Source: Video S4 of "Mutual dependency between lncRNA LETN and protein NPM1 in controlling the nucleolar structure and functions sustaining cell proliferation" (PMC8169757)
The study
The authors investigate a human long non-coding RNA, LETN, and NPM1, an abundant protein of the nucleolus (the membraneless compartment in the nucleus where ribosomal RNA is made). They use human cancer cell lines to ask how the two are related and what they do.

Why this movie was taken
It is one of several live-cell examples following both molecules over time. HUH7 human liver cancer cells were co-transfected with three plasmids: NPM1 fused to mCherry (red), LETN carrying MS2 tags, and an MS2-GFP fusion protein that binds the tags and so marks the LETN RNA (green). Both are exogenously expressed; no knockdown is described for this movie. Four panels: top left, overlay of all channels ("All"); top right, EGFP; bottom left, mCherry; bottom right, transmitted light ("TD"). Confocal imaging began 24 h after transfection, one image every 15 min for up to 12.5 h according to the methods; the file has 61 frames and no printed clock, so the exact timing of this movie is unsure. Scale bar 10 µm.

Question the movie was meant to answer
Where are the tagged RNA and NPM1 in living cells, and how do their distributions compare over time?

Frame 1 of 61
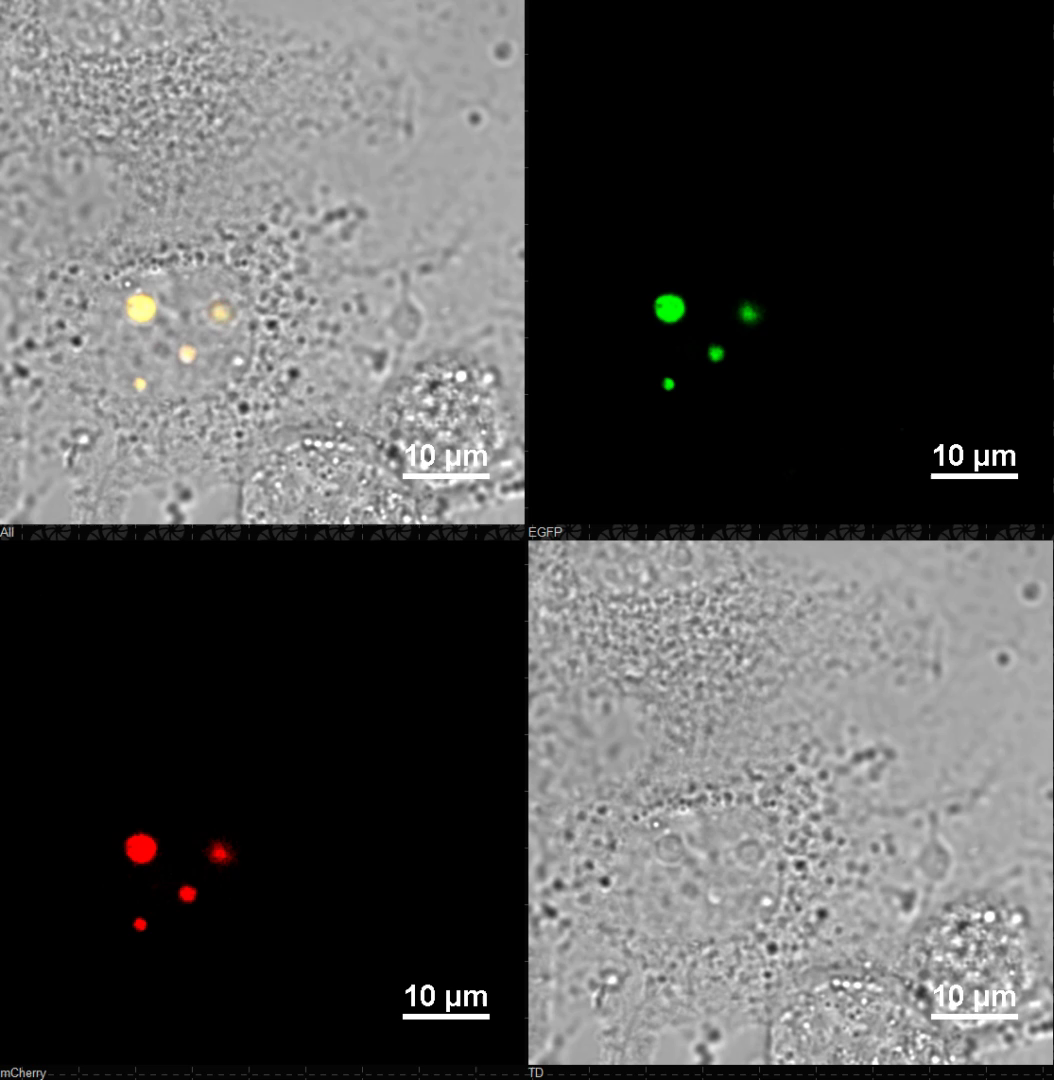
The system is the nucleolus of a living HUH7 liver cancer cell. Nucleoli are liquid-like condensates that form around ribosomal DNA, where rRNA is transcribed, processed and assembled into ribosomal subunits. NPM1 builds much of their outer, granular layer: its pentamers bind RNA and arginine-rich proteins through many weak contacts, so molecules exchange while the body persists. The experiment asks whether tagged LETN shares this compartment with NPM1 and stays with it over time.

This cell is in interphase, with a clear nucleus surrounded by granular cytoplasm, probably rich in lipid droplets and other vesicles. NPM1-mCherry is concentrated in four separate nuclear bodies, from roughly 1 to 3.5 µm across, and MS2-GFP, reporting LETN, occupies the same four. The largest body and the fainter, fuzzier one match round nucleolus-like outlines in transmitted light; the fainter one probably lies partly out of focus. The rounded shapes fit condensates shaped by surface tension, though one frame cannot show fluidity.

Almost no nucleoplasmic signal appears for either marker, so both are strongly enriched in these bodies, although display settings could hide a dilute pool. Neighbouring cells show no label, probably because they were not transfected. Overlap at this resolution shows shared location, not direct binding, and both molecules are overexpressed.

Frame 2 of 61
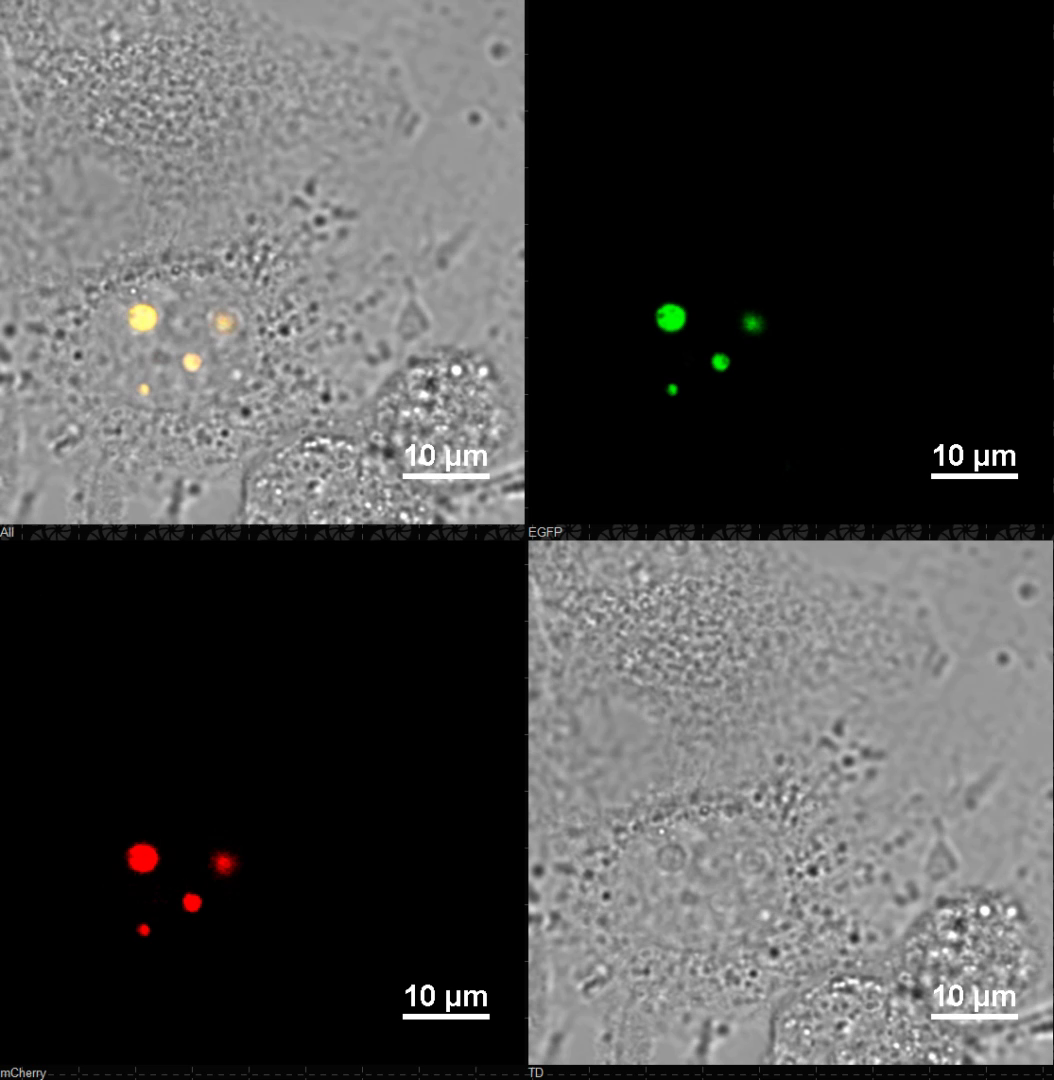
The four nucleoli persist as separate bodies, and NPM1 and LETN stay together in each one over this interval of probably about 15 minutes. All four move in the same direction by roughly 0.8 to 1.2 µm, nearly keeping their arrangement, so most of this motion belongs to the nucleus as a whole. Stage drift is unlikely because particles lying on the substrate away from the cells stay in place to within about 0.2 µm. Cytoskeletal forces on the nucleus of a slowly moving cell are a likely cause, and the surrounding vesicles rearrange too.

The middle body looks slightly larger and the smallest slightly smaller, in both markers. Material could be passing from one to the other, but a small tilt or focus change of the nucleus would bring different slices of each body into view, and that is the simpler reading. No fusion or splitting is visible. Keeping the same location while the nucleus moves supports stable co-residence, although it says nothing about how fast individual molecules exchange.

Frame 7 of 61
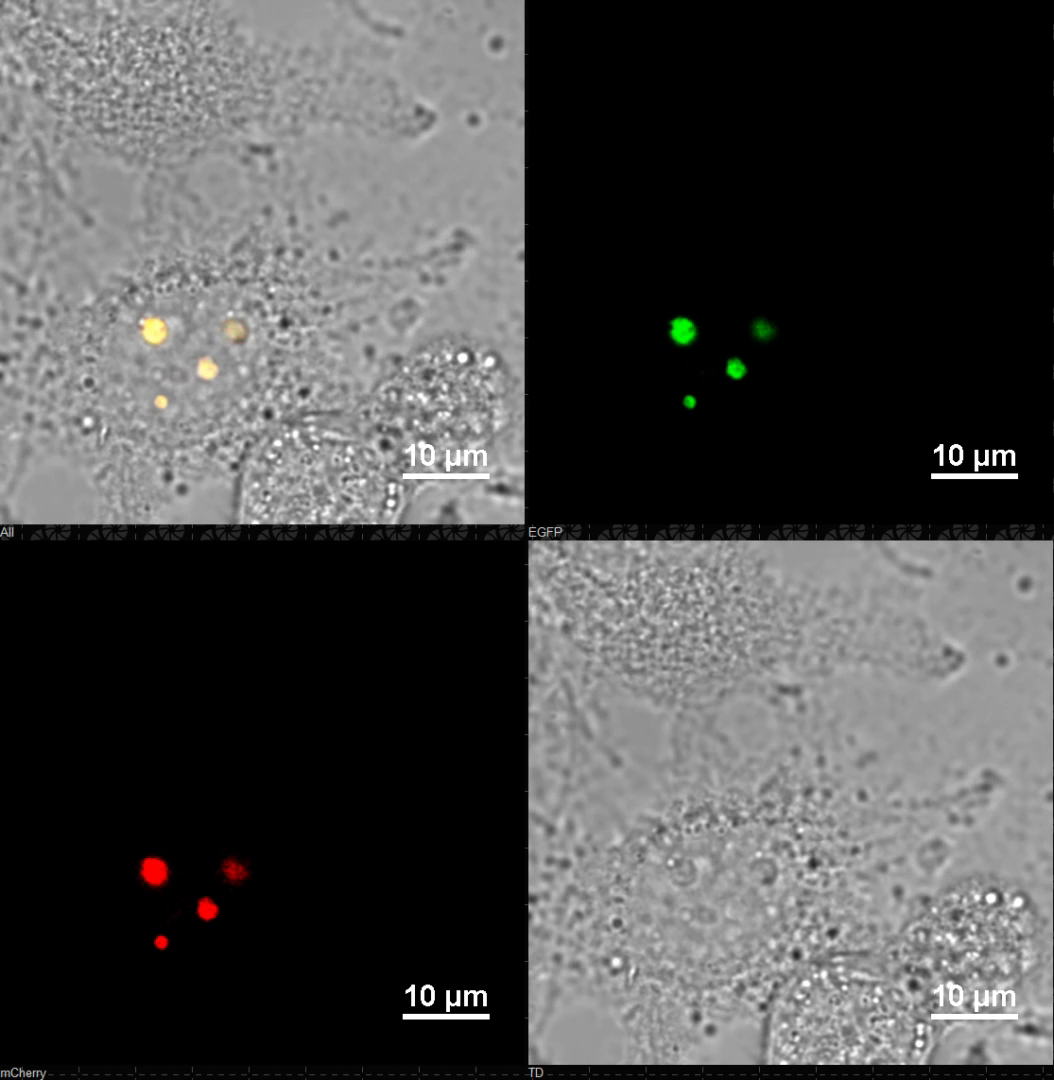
The nucleus keeps moving and also turns slightly, carrying its four nucleoli as a nearly rigid set. Over probably about 75 minutes, each body travels roughly 1.5 to 2.4 µm. The lines joining them rotate the same way by about 4 to 6°, while most spacings barely change. Nuclear rotation of this kind is driven in other cultured cells by cytoskeletal forces on the envelope, and that is probably happening here; the chromatin around the nucleoli likely limits how far they wander relative to one another.

The cells also begin to separate. Thin margins between this cell and the neighbour above the nucleus withdraw, and smooth, probably bare patches between them grow several-fold, so both cells are probably retracting their edges.

NPM1 and LETN remain together in all four bodies, with no fusion, splitting or visible escape of either. The largest body shrinks slightly in outline, the faint one dims, and the middle and smallest look a little bigger, in both markers. A nucleus tilting through the optical section could explain this without transfer of material. The smallest body's earlier shrinkage has reversed, which weakens the idea that it was losing material to the middle one.

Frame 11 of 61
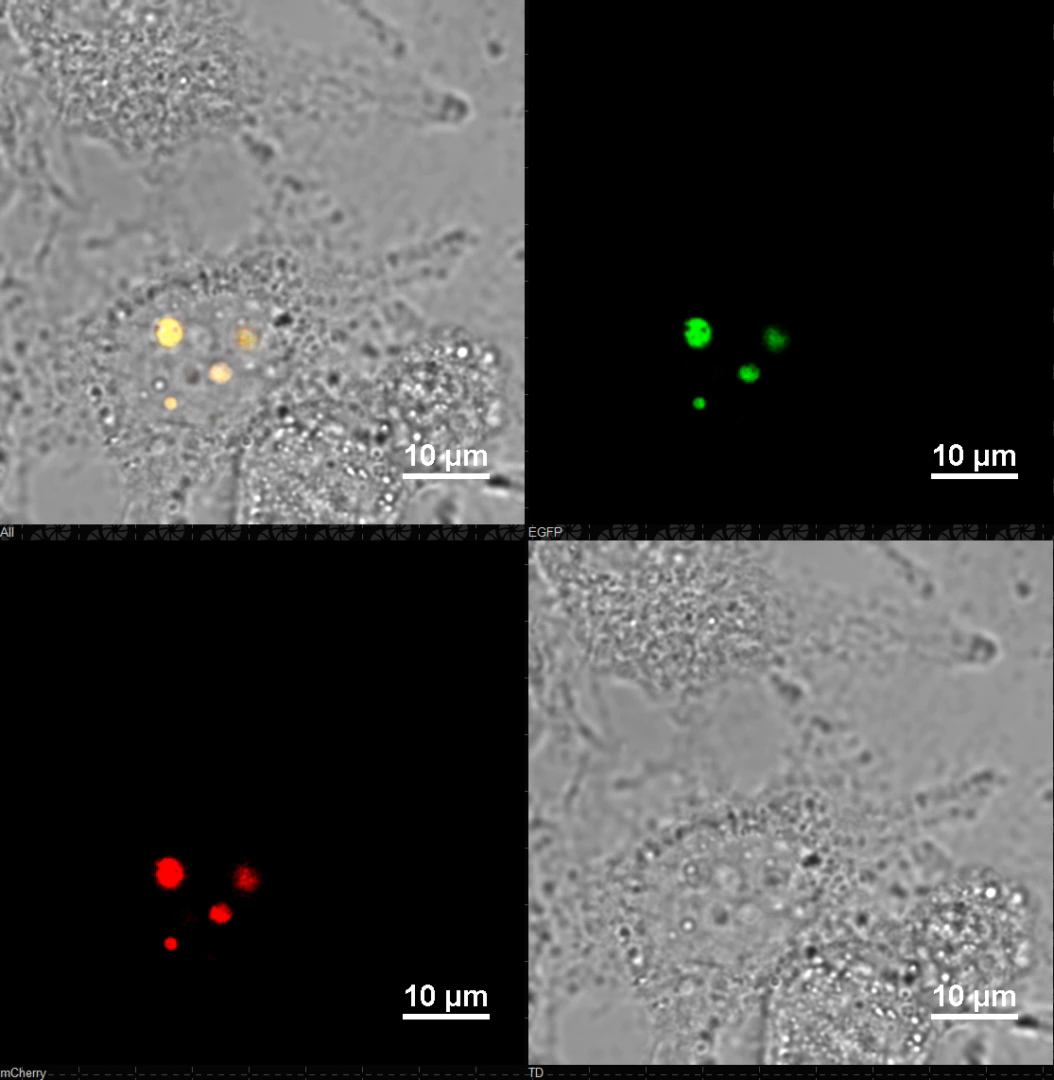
The nucleus turns back, undoing most of its earlier rotation, while its four nucleoli stay in place inside it. Over probably about an hour, each body travels roughly 1.1 to 1.8 µm and the lines joining them swing by about 2 to 5° in the opposite direction to before. Most spacings change by less than about 5%; the distance from the middle to the faint, blurred body shrinks by about 8%. The nucleus therefore rocks rather than spinning steadily, as expected if opposing cytoskeletal forces act on it. The smooth gap to the neighbour across it keeps widening.

NPM1 and LETN stay together in all four, without fusion or splitting. The middle body dims and then partly recovers in both markers, LETN more strongly, so this is more likely a focus change than selective loss of RNA.

The largest nucleolus shows small dark gaps in the LETN signal, while NPM1 looks nearly uniform there, perhaps because its display is near saturation. Such gaps could be fibrillar centres and their surrounding layer, where NPM1 is depleted in other cells, or nucleolar vacuoles; no marker here can tell these apart. A barely detectable NPM1 patch beside the middle body, near a round structure in transmitted light, could be a fifth nucleolus out of focus.

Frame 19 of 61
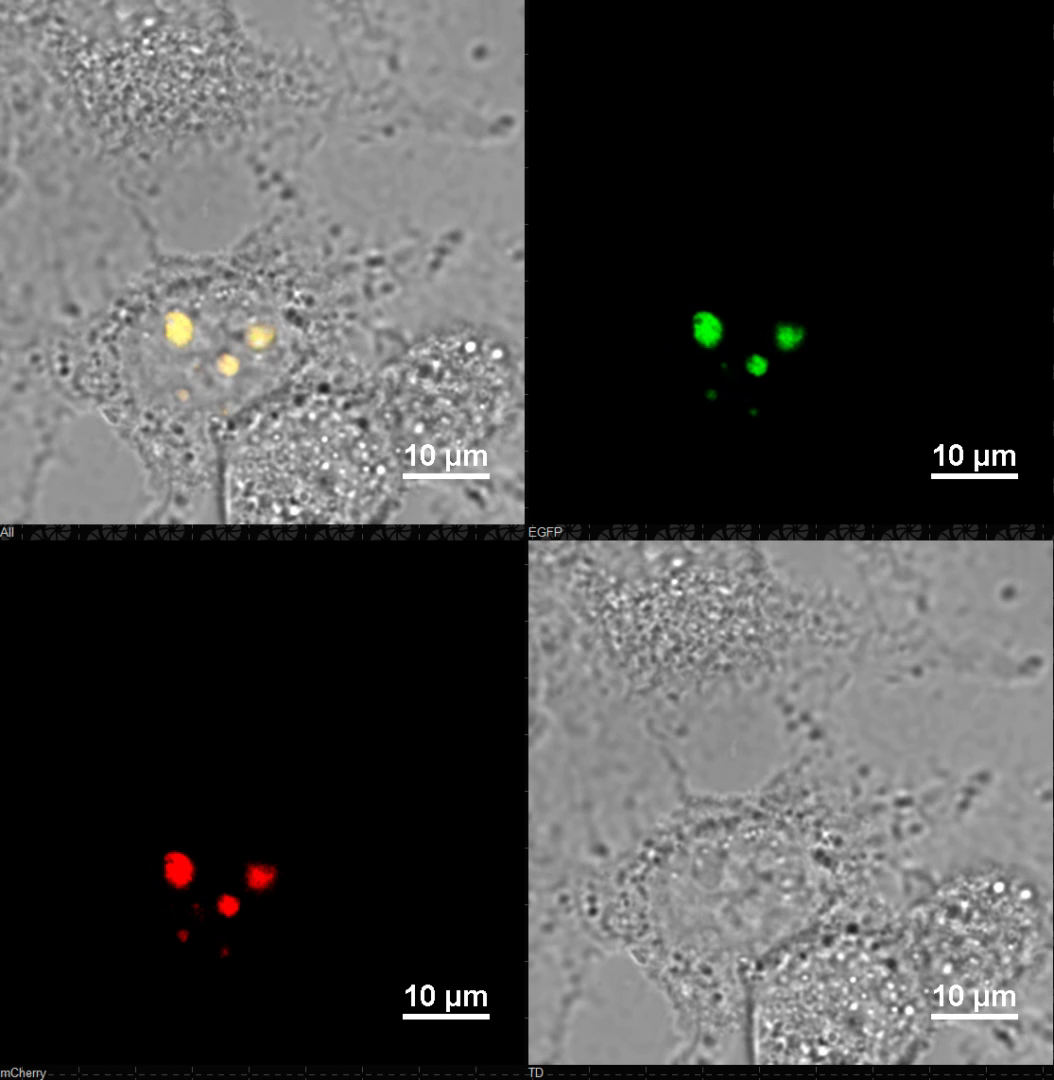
The nucleus is probably tilting or changing shape as it moves, so the optical section now cuts a different set of nucleoli. Over probably about two hours, the four bodies travel roughly 1.2 to 1.7 µm. Unlike earlier, they do not turn as one rigid set: the largest and the faint one draw apart by about 6%, while the largest moves about 6% closer to both the middle and smallest ones. The whole cell is retracting at its edges: the clear space beside its trailing side about doubles and the gap to the neighbour across it widens, which could change the forces on the nucleus.

The smallest nucleolus dims while the faint one brightens and its visible area grows from about 7 to 10 µm². Two tiny bodies become visible, one matching the suspected fifth nucleolus, which strengthens that reading. Both markers show each change, so LETN and NPM1 still share every detectable nucleolus. Focus explains this more simply than new assembly or transfer: faint traces were already there, and the faint body's outline in transmitted light was already about 3.5 µm wide at the start.

The largest body elongates, and its edge now has a notch in both markers, perhaps a region that excludes both molecules. No fusion or splitting is seen.

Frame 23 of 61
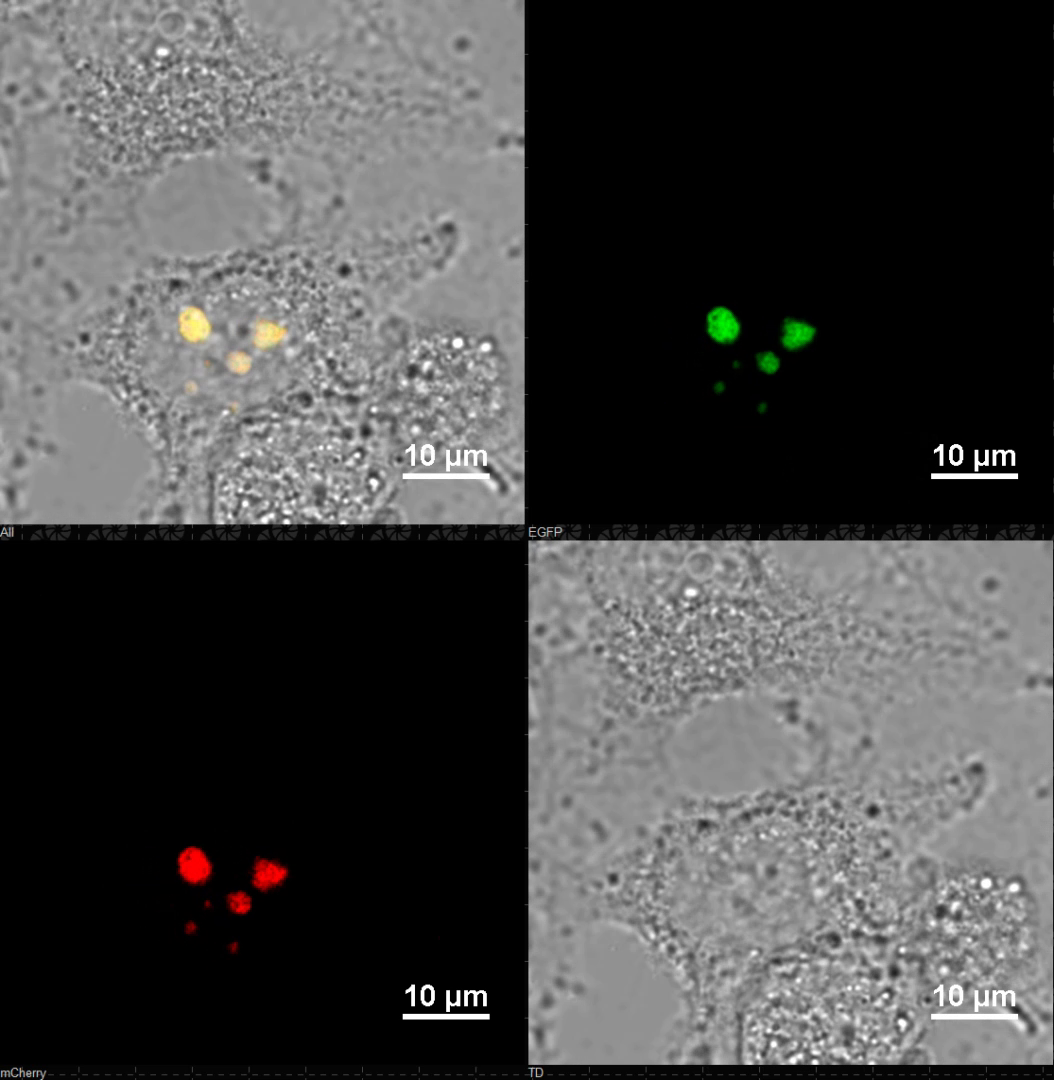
The nucleus keeps shifting while its outline in the optical section probably changes, carrying the nucleoli along by unequal amounts. Over probably about an hour, the largest travels roughly 1.8 µm but the once-faint body only about 1 µm, so they end about 8% closer, more than reversing their earlier separation. This favours reversible tilt or deformation of the nucleus over steady drifting apart. The cell's border on the trailing side draws in as the clear space beside it widens by nearly half, so the whole cell is retracting or repositioning.

The large nucleoli now present bigger cross-sections in both markers: the once-faint one enlarges by about a quarter and grows sharper and more angular, while the largest gains about a tenth. The once-faint body is probably still coming into focus. The largest was already sharp, so its increase could be real growth, flattening or tilt.

The largest nucleolus shows small gaps in NPM1 as well as LETN. This weakens the idea that only LETN is depleted there; display saturation probably hid the NPM1 gaps earlier. Fibrillar centres or vacuoles remain candidates. The middle body dims and becomes mottled late in the interval, and both tiny bodies remain. No fusion or splitting is seen.

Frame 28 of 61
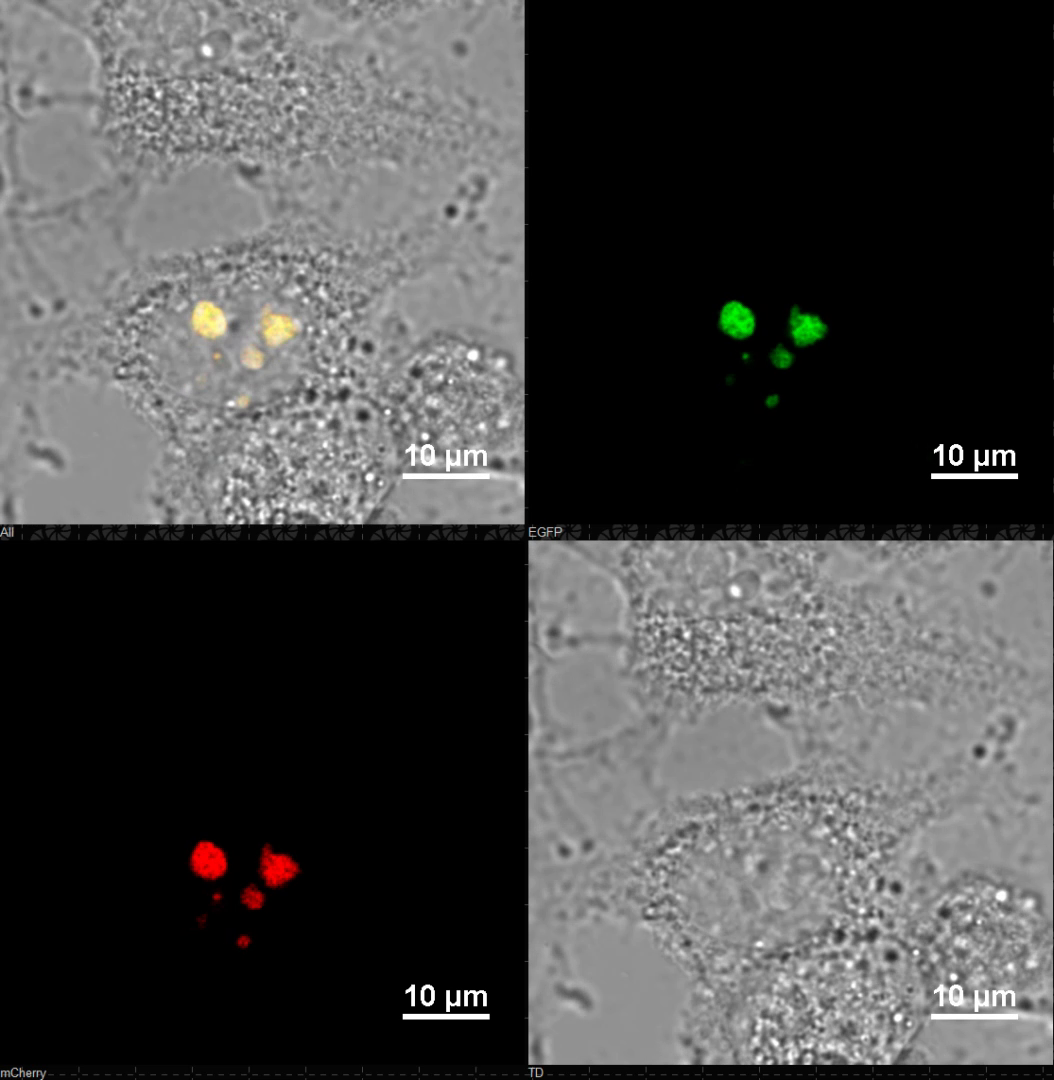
The two large nucleoli continue to enlarge in cross-section, in both markers, while the nucleus is carried further the same way with little net turning. Over probably about 75 minutes the once-faint body grows from about 13 to 16 µm² and the largest from about 15 to 16.5 µm², bringing them to nearly equal size. Refocusing probably explains much of this for the once-faint body; for the largest, which has stayed sharp, growth, flattening against the substrate or tilt all remain possible.

The nucleoli shift unequally, by roughly 1.2 to 1.8 µm, and the two large ones end about 8% closer, continuing their approach, although the once-faint body's changing shape contributes. It gains a projection on its far side from the middle body, in both markers. This could be a lobe turned into view, an out-of-focus body overlapping it, or real deformation; fusion cannot be claimed. One small nucleolus nearly vanishes while the other two small ones become clearer, and the middle one dims. LETN and NPM1 change in parallel, so tilting through the focal plane remains likelier than disassembly or transfer.

Further clear spaces open beside the neighbour across the gap, whose borders probably retract, so the monolayer itself keeps loosening.

